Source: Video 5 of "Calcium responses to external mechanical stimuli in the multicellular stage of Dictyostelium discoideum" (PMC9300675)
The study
Starved Dictyostelium amoebae gather into cell masses called mounds, which later become migrating multicellular slugs. The authors use genetically encoded fluorescent sensors to film calcium inside cells across these stages, and also test how slugs respond to mechanical stimuli.

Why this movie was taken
It is part of the description of unstimulated development and covers the early (loose) mound stage. The cells express the calcium sensor GCaMP6s (green, brighter when cytosolic calcium rises); the strain is presumably wild-type AX2, as the legend names no mutant. In the developmental series, early mounds are described as having streams of cells. Cells were plated on water agar and covered with liquid paraffin. Single panel, epifluorescence, stated interval 20 s; the printed clock runs from 00:00 to 15:00, read as minutes:seconds. Scale bar 500 µm according to the legend. Thickness of the tissue can also affect brightness in epifluorescence.

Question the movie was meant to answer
How does the calcium signal behave over time and space in an early mound, and does it change at all?

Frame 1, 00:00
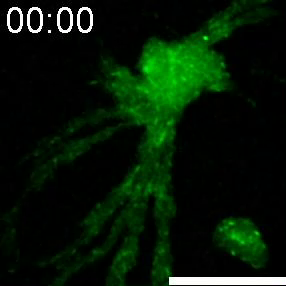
Starved Dictyostelium amoebae are still gathering into this early mound: several streams, some branching, converge on a lobed central mass a few hundred micrometres across, while a separate compact aggregate without obvious streams sits nearby. From other work, starved cells secrete and relay pulses of cAMP. Each cell senses the passing wave through cAMP receptors, crawls toward its source and releases more cAMP, while cell adhesion helps hold neighbours together in streams. Receptor activation also raises cytosolic calcium, through entry across the plasma membrane and release from internal stores involving IplA, an IP3-receptor-like channel. A cAMP wave can therefore have a calcium wave travelling with it.

GCaMP6s reports that calcium here, and the movie asks whether it holds steady, flickers in single cells, or rises together across the mound and its streams. At this moment the sensor glows throughout, most strongly in the mound body and more weakly in the streams. That difference may only reflect more cells stacked in the mound, so it does not establish higher calcium per cell. Scattered brighter spots in the streams and the separate aggregate are probably single cells or small groups with raised calcium or more sensor. No distinct wave band stands out, but one frame cannot show whether calcium is at rest or between pulses.

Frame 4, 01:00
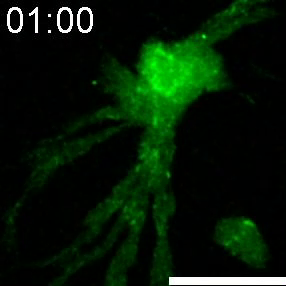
Calcium in this early mound is not steady: a group of cells in one lobe of the mound raises cytosolic calcium together. GCaMP6s brightens there only slightly at first, then sharply in the last 20 seconds, forming a curved band around part of the lobe while the rest of the mound changes less. The mound's outline barely alters, and amoebae crawl only about 10 µm per minute, so cell stacking cannot easily explain so fast a rise. The curve may be an expanding ring or the start of a rotating wave; its path is not yet clear.

In the main stream, weaker bright patches shift away from the mound by roughly 70 µm in this minute. That is too fast for crawling cells, and opposite to the expected inward traffic, so it probably reflects cAMP relay activating successive cells. The patch near the mound at the start may therefore have been a faint wave, which my first note missed. In the separate aggregate, the central signal fades and one edge brightens, so calcium shifts there too.

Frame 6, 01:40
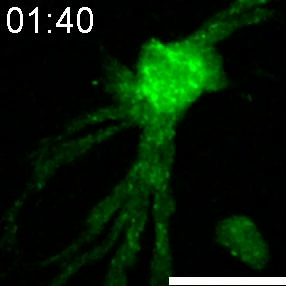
Calcium excitation spreads outward through the mound, recruiting new cells at its front while some cells behind it begin to recover. The curved band of high GCaMP6s signal has widened into an irregular ring spanning much of the mound, and the upper part of the lobe where it was seen has dimmed. Its edge advanced about 70 µm toward the main stream and probably further across the mound, or roughly 100–200 µm per minute. The amoebae cannot crawl that fast, so successive cells must be switching on, probably through cAMP relay. This favours an expanding ring over a rotating wave, although one turn of a spiral could still look like this.

In the main stream, two faint patches keep moving away from the mound at about 100 µm per minute, suggesting that earlier pulses precede this one. The interior of the ring still glows, so calcium falls more slowly than it rises, or stacked cells at different phases overlap. In the separate aggregate, the bright edge fades.

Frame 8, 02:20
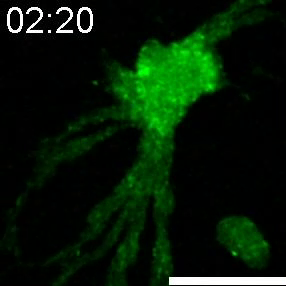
The calcium wave has now crossed most of the mound and is entering the streams, as relay recruits cells ever farther out while those behind recover. The high GCaMP6s signal has reached the base of the main stream and the mound's far flank on the opposite side, advancing roughly 70–100 µm in 40 seconds. The centre has become dimmer and more even. This steady pace suggests each cell is triggered by its neighbour, probably through cAMP, rather than by a signal that weakens with distance.

Spreading toward opposite edges further favours an expanding ring. However, one patch near the notch in the mound's flank stays bright without moving, so those cells hold calcium longer, are being re-excited, or sit where the tissue is thick; a slow-turning spiral tip there is still possible.

Ahead of the front, the main stream's trunk has dimmed, while faint patches sit farther out near and beyond the fork. These cells are probably between pulses, and the arriving front will test that.

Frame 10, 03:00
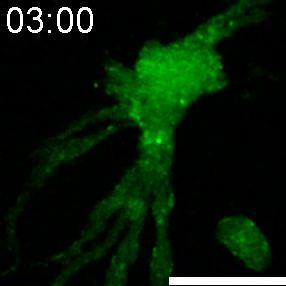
The calcium wave leaves the mound body and continues along the streams, while cells at the mound's free edge, with no neighbours beyond to recruit, simply recover. GCaMP6s now marks a narrow band across the top of the main stream's trunk, with the mound behind it dimmer. That band advanced about 65 µm in 40 seconds, close to the pace inside the mound, so relay does not falter where the tissue narrows. Active cells also appear farther along the opposite stream and at the base of the side streams.

The bright patch near the notch faded within 20 seconds, which weakens my suggestion of a spiral tip there and again favours an expanding ring. The mound centre keeps a smooth glow, probably because thick tissue adds up resting signal, and no new pulse is clear.

Beyond the fork, faint active patches lie roughly 250 µm ahead of the band, probably an earlier pulse. At about 100 µm per minute, that spacing implies pulses 2–3 minutes apart, so the mound should fire again soon.

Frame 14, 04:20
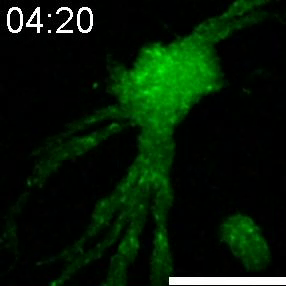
The mound is firing again while its previous calcium wave is still travelling out along the streams. From about 03:40, scattered cells on the flank bearing the small side lobe raise GCaMP6s signal, and by 04:20 the activity has spread into the adjoining mound body. This comes roughly three minutes after the first sharp rise, about when predicted, so the mound is probably a repeating source of cAMP pulses. The front is patchy, so a new ring and a returning spiral arm both remain possible.

The trunk band has reached the fork, about 160–170 µm in 80 seconds, and the trunk behind it has dimmed. That is about 120–130 µm per minute, so relay quickens slightly along the trunk. Patches in the branches beyond move outward at a similar speed, keeping their spacing, as expected of successive relayed pulses.

The separate aggregate brightens centrally around 03:20–03:40, then fades, probably driven by its own pacemaker.

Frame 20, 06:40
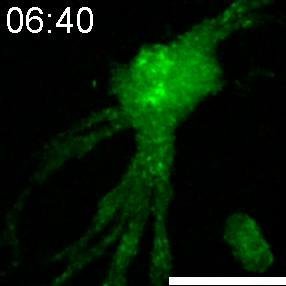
The mound keeps generating calcium waves, now from an excited zone that stays in and beside the lobe instead of sweeping past. The active cells there fire in order around the lobe: the flank first, then the side nearer the free edge at about 04:40–05:20, then the side facing the mound's centre by 06:20–06:40. GCaMP6s shows this as a flank patch that fades by 05:20, a curved, branched front at 05:40 and a brighter arc by 06:20, while lobe cells near the notch light up again. Cells that recover and are soon re-excited by neighbours could sustain this. A ring would move outward in all directions, so a rotating or broken wave now looks more likely, although only about half a turn has been made.

Meanwhile, another patchy wave descends the main stream's trunk, reaching mid-trunk by 05:20–06:00 and approaching the fork by 06:40. At mid-trunk it follows the previous wave by about 2.3 minutes, within the predicted range. Between these pulses the lower trunk dims, so its cells recover. Scattered cells in the opposite stream also brighten by 06:40.

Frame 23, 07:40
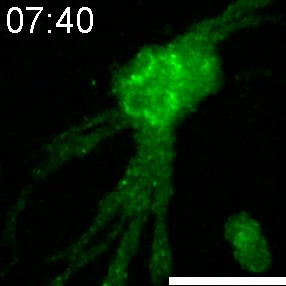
The excited zone that had stayed near the lobe now breaks out, recruiting cells across most of the mound. At 06:40 GCaMP6s marks two active groups, one in the lobe and one in the centre. By 07:20 they have joined into one irregular ring, which by 07:40 reaches the base of the main stream at roughly 100 µm per minute, within the range of the earlier relayed waves.

The ring is not simply expanding: on the flank its two broken ends curl inward, one beside the notch and one around a dimmer patch in the adjoining lobe. Cells on the trunk-facing side fire by 07:20–07:40, and flank cells that fired near 03:40–04:00 fire again at 07:40. Excitation has thus gone around the lobe once in about four minutes, by way of the free edge, the centre and the trunk side. This is the clearest sign yet of re-entry. However, the flank and trunk-facing cells fire almost together at the end, so two wave arms meeting there, rather than a single arm, may close the circle.

The previous pulse moves past the fork into the branches, leaving the trunk dim, and active spots move outward along the side stream. If trunk cells have recovered, the new front should reach the fork around 10:00. Calcium in the separate aggregate also rises, peaking near 07:20.

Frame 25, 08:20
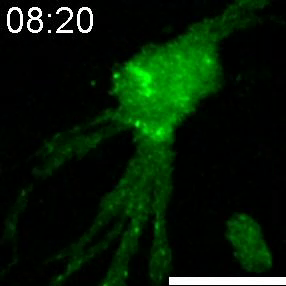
The mound splits into two kinds of activity: a wave that leaves along the main stream, and a front that turns back from the flank into the lobe while most of the mound recovers. The outgoing front has narrowed to the top of the trunk, about 55 µm beyond its 07:40 position, and the mound behind it is dimmer and more even.

The curled end beside the notch moves about 60 µm inward by 08:00, then lengthens and sharpens by 08:20 into a hooked GCaMP6s line roughly 120 µm long. Its cells fire just after the flank cells beside them, and about four minutes after their own last firing at 04:20–04:40. Such a front with a free end, re-exciting recovered neighbours, is best explained as a rotating wave starting a second turn. In aggregating fields, spirals form where a wave breaks at the border between refractory and recovered cells (PMC10027319), and the half-recovered lobe could provide that border. A new pulse starting at the flank at the right moment remains possible.

In the branches, scattered cells brighten beyond the fork, probably the previous pulse. Calcium in the separate aggregate falls back to an even level.

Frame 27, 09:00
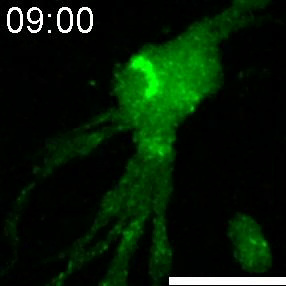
Cells between the lobe and the mound's centre fire more strongly and more in step, turning the ragged hook into a smooth crescent. GCaMP6s signal there brightens and thickens to about 40 µm, while the lobe on its concave side dims. The crescent's outer side moves only about 25–30 µm toward the centre in 40 seconds, its upper end reaches the mound's edge, and its lower end hardly shifts. That nearly fixed free end is what a rotating wave tip would show as the second turn begins, but an arc spreading from a new pulse in the lobe could look similar. The slow advance probably means that the cells ahead are still recovering from the last wave.

That last wave moves about 70 µm down the main trunk, near 100 µm per minute, and should reach the fork near 10:00. Behind it, most of the mound dims, with only scattered active cells on the far flank. In the separate aggregate, cells brighten at one edge and then nearer the middle, beginning another local rise.

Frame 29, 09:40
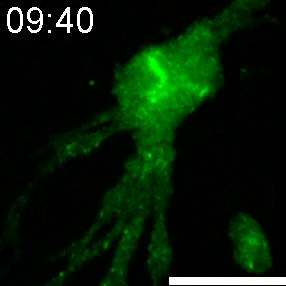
The active cells in the mound now hand calcium excitation on as a front that appears to pivot. The upper end of the crescent shifts roughly 50–60 µm along the mound's free edge and the middle about 40 µm toward the centre, while the lower end moves only about 20 µm and breaks into a patch curling back toward the lobe. A ring from a new pulse should move outward along its whole length, so this supports a rotating wave that repeats the order of the previous turn: flank, free edge, then centre. The front also thins as cells behind it recover.

The scattered active cells I noted on the far flank were not simply leftovers: at 09:20 a broken line of high GCaMP6s signal joins that flank toward the centre, nearly meeting the crescent, and by 09:40 is strongest at the flank. It may be a second wave fragment.

The trunk wave frays as it nears the fork, roughly on time. Spots brighten farther out along the side stream, and activity in the separate aggregate spreads inward from its edge.

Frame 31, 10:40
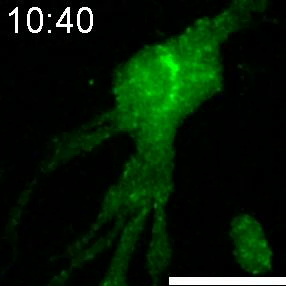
The crescent-shaped calcium wave now advances along its whole length, passing excitation from the lobe toward the mound's centre. GCaMP6s shows the front thinning and breaking in its middle at 10:00, then rejoining by 10:40 as one arc from the notch toward the main stream's base. The lower end, nearly fixed before, has moved about 50–70 µm, as far as the rest. The wave is therefore not pinned to a fixed pivot: if it is rotating, its tip is drifting toward the trunk and the path it must travel around is widening. An arc from a pulse in the lobe fits this interval taken alone. At roughly 45 µm per minute the middle is still slow, probably because cells ahead are still recovering.

Behind it, lobe cells begin to glow diffusely again, perhaps the next pulse or only incomplete recovery. The flank activity fades by 10:00, and streaky patches appear nearer the opposite stream by 10:40, probably the same fragment moving on.

The trunk wave travels roughly 120–150 µm to the base of the branches, leaving the trunk dimmer, while calcium in the separate aggregate evens out.

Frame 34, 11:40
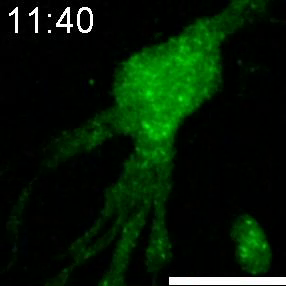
The mound's crescent wave divides: its upper part dies out near the notch, while its lower arm sweeps on around the lobe to the main stream's base. GCaMP6s in the lower half dims at 11:00 but stays traceable as a thin arc, which by 11:20 reaches the trunk's base as a sharp band and by 11:40 still curves back toward the mound's far edge. The cells on the centre side and then the trunk side have thus fired in the same order as in the previous turn, as a drifting rotating wave would make them. An arc spreading from the lobe could also arrive this way. Most of the mound behind it glows diffusely, its cells probably recovering at different phases.

The band advances about 30 µm in 20 seconds, near 90 µm per minute. A weaker band lies roughly 100 µm ahead, about a minute's travel; it may be a fragment shed earlier from the crescent's lower end or a separate pulse.

The near part of the side stream also brightens. The separate aggregate fires in a short band at 11:20, and its activity then spreads through the centre, about two minutes after its last rise.

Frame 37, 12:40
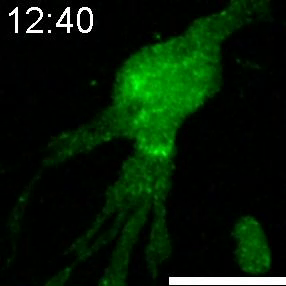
The mound sends two calcium waves down the main stream in quick succession, and the second lags because the trunk cells it enters are probably still recovering. The weaker band reaches the lower trunk, about 140 µm in a minute, while the GCaMP6s band behind it advances only about 80 µm, slower than the 95–100 µm per minute of earlier waves over the same stretch. Their gap has grown to roughly 160 µm, more than a minute's travel, which favours two closely timed waves over fragments of one.

In the mound, the far end of the band's arc fades at the free edge after 12:00, while the other end curls back up the flank as a small active group nearer the trunk. By 12:40 cells on the flank next to the side stream also fire sharply, about five minutes after they last fired. This may be the rotating arm coming round again, but the flank patch lights before the cells between it and the small group, so a fresh pulse from that flank is equally possible.

Active spots also shift outward along the side stream. The separate aggregate recovers to an even signal by 12:20.

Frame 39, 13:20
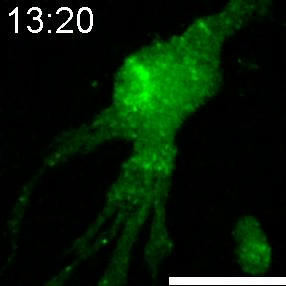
The flank that fired at 12:40 now drives a larger calcium wave into the mound. At 13:00 GCaMP6s signal spreads both ways from it: toward the free edge, and in streaks down the outer flank, where it comes close to the smaller active group nearer the trunk. By 13:20 the two have merged into one body of active cells whose leading side is an arc reaching the free edge, bowed toward the centre and advanced about 30–45 µm. The joining could be a returning arm closing its circle, but spread in both directions from the flank is what a local pulse would give, so this second return is less certain than the first. It resembles the 09:00 crescent, so this region probably starts or restarts waves repeatedly.

The trunk wave now travels about 70 µm in 40 seconds, near 100 µm per minute, while the band broadens and frays. The follower has thus regained the usual pace, as expected if the cells farther down have had longer to recover.

A thin line of active cells appears at the opposite stream's base, probably another wave leaving the mound. The separate aggregate fires again in its lower half, about two minutes after its last rise, supporting a rhythm of its own.

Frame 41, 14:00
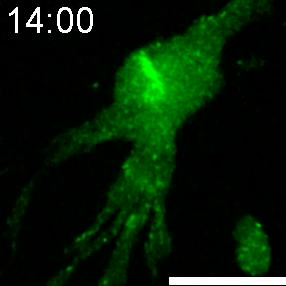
Cells between the lobe and the mound's centre relay the new calcium wave inward, and the ragged arc tightens into one intense front as flank cells behind it recover. The front's lower half jumps about 50 µm by 13:40, then advances only 10–15 µm by 14:00, while the upper half moves more evenly, about 15–25 µm per 20 seconds. That stall probably means the jump carried excitation into cells still recovering. GCaMP6s signal in the lower end now curls back toward the flank, much like the 09:00 crescent five minutes earlier. The repeat fits either a rotating wave beginning another turn, about a minute longer than the last, or a preferred initiation site on this flank.

In the trunk, the follower wave frays but moves roughly 80 µm, near 120 µm per minute, and activity ahead of it enters the branches. Scattered spots replace the line at the opposite stream's base, only weakly supporting an outgoing wave. The separate aggregate peaks in a short band at 13:40, then mostly recovers.

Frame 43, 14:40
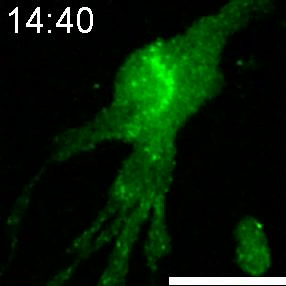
Cells ahead of the mound's front are excitable again, so the calcium wave advances along its whole length, from the lobe into the centre. GCaMP6s shows the hook opening into an arc bowed toward the centre. Its middle moves about 50–60 µm in 40 seconds, faster than in the previous interval, and its lower end extends roughly 60–70 µm toward the main stream, mostly after 14:20. The free end did not stay pinned, but neither did the previous crescent's, whose lower arm also opened out before sweeping to the trunk. The same sequence is therefore repeating, whether from a rotating wave with a drifting tip or from a preferred initiation site.

The arc breaks into spots, and the lobe behind keeps a diffuse, speckled glow, probably from cells recovering out of step. A small group at the side stream's base brightens ahead of the arc.

The trunk wave reaches the base of the outer branches, near its usual pace, leaving dimmer cells behind. The separate aggregate is mostly even, between its pulses.

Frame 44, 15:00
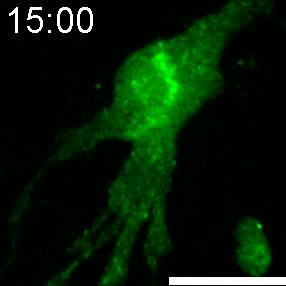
The mound hands its calcium wave to the streams as the movie ends, and the lower part of the front travels faster than the rest. GCaMP6s shows the arc splitting: its lower part advances about 40–45 µm in 20 seconds, near the usual relay pace, and meets the active group at the side stream's base in a weaker, broken band across the mound's exit. The bright upper part moves only about 15–25 µm, probably through cells that are less recovered. The two parts now wrap around the lobe from free edge to side-stream flank, as the arms did at 07:40 and less completely at 11:20. This fits a wave circling the lobe with a drifting tip, but an arc spreading from the flank would look the same until cells there fire again, and the movie ends first. A short streak of active cells in the lobe may be the next pulse or late recovery.

Waves neared the main stream's base around 08:20, 11:20 and now, so the mound sends pulses out repeatedly, roughly every 3–4 minutes here. In the branches, active spots lie farther out and the trunk behind is dimmer. The separate aggregate brightens in its lower half, apparently starting another pulse of its own.

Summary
Starved Dictyostelium amoebae in this mound and its streams pass calcium rises from cell to cell. From other work, cAMP relay probably drives this: each cell senses cAMP, raises calcium, releases more cAMP, then becomes temporarily refractory. The same signal guides cells inward while the wave runs outward.

GCaMP6s reports a sharp rise in one mound lobe at 01:00, which spread as a ring across most of the mound by 02:20 and entered the main stream by 03:00. Stream waves usually travelled about 80–130 µm per minute, far faster than crawling. From about 03:40 the pattern changed: cells fired in order around the lobe, from the flank past the free edge and centre to the trunk side, returning to the flank near 07:40 as a broad front left along the main stream. A crescent then repeated that order from 08:00; its lower arm reached the trunk's base by 11:20. Another crescent formed from the flank at 12:40–14:00 and was reaching the streams at 15:00. Two closely spaced waves descended the trunk around 12:40, the second slower at first. Meanwhile the mound rounded up and a nearby aggregate fired separately.

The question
The movie clearly shows that calcium changes: it rises in repeated, propagating waves, with local flickers and recovery between them. Intervals are irregular, roughly 2–4 minutes in the trunk and 4–5 minutes at the mound's flank, similar to the roughly 4-minute cAMP rhythm measured in wild-type streaming aggregates (PMC6478855). Frames 01:00–03:00 show an expanding ring; 03:40–08:20, one circuit around the lobe and a new crescent; and 12:40–15:00, a similar crescent. Tissue thickness may explain the mound's steady glow but not these rapid moving fronts.

The spatial answer is a change from an expanding ring to activity that circles the lobe. One turn can be followed, although its last third fires almost at once, so two arms meeting there may close the circle. The next return is not fully traced, because the flank fired before its neighbours. The movie does not measure cAMP, calcium source, absolute concentration or effects on movement.

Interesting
First, excitation returned to the same flank near 07:40 and 12:40. I think a rotating wave with a drifting tip explains the first return best; a local pacemaker may explain the second. Faster imaging with a cAMP sensor, plus local ablation of the flank, could separate them: re-entry needs an unbroken path, a pacemaker needs only its source cells.

Second, fronts slowed or stalled in the mound, and the second of two closely timed trunk waves began at about 80 µm per minute where earlier ones ran at 95–100, then caught up to the usual pace. Incomplete recovery is plausible, but uneven cell packing or out-of-focus depth could contribute. Timed local cAMP pulses at different intervals, with confocal imaging, would test whether speed depends on recovery time.

Third, between 00:00 and 15:00 the side lobe merges into the mound, the side streams join near it, and the main branches appear to zip together, moving the fork outward. The remodelling is fairly certain; whether calcium waves drive it is unknown. Cells lacking iplA were reported to aggregate although no calcium rise to cAMP was detected, but later work found delayed aggregation and breaking streams (PMC555532), so calcium may support stream integrity rather than be required for gathering. Cell tracking in wild-type and iplA-null mounds, monitoring cAMP waves too, could test this. Adhesion mutants would test whether cell contact drives the zipping.

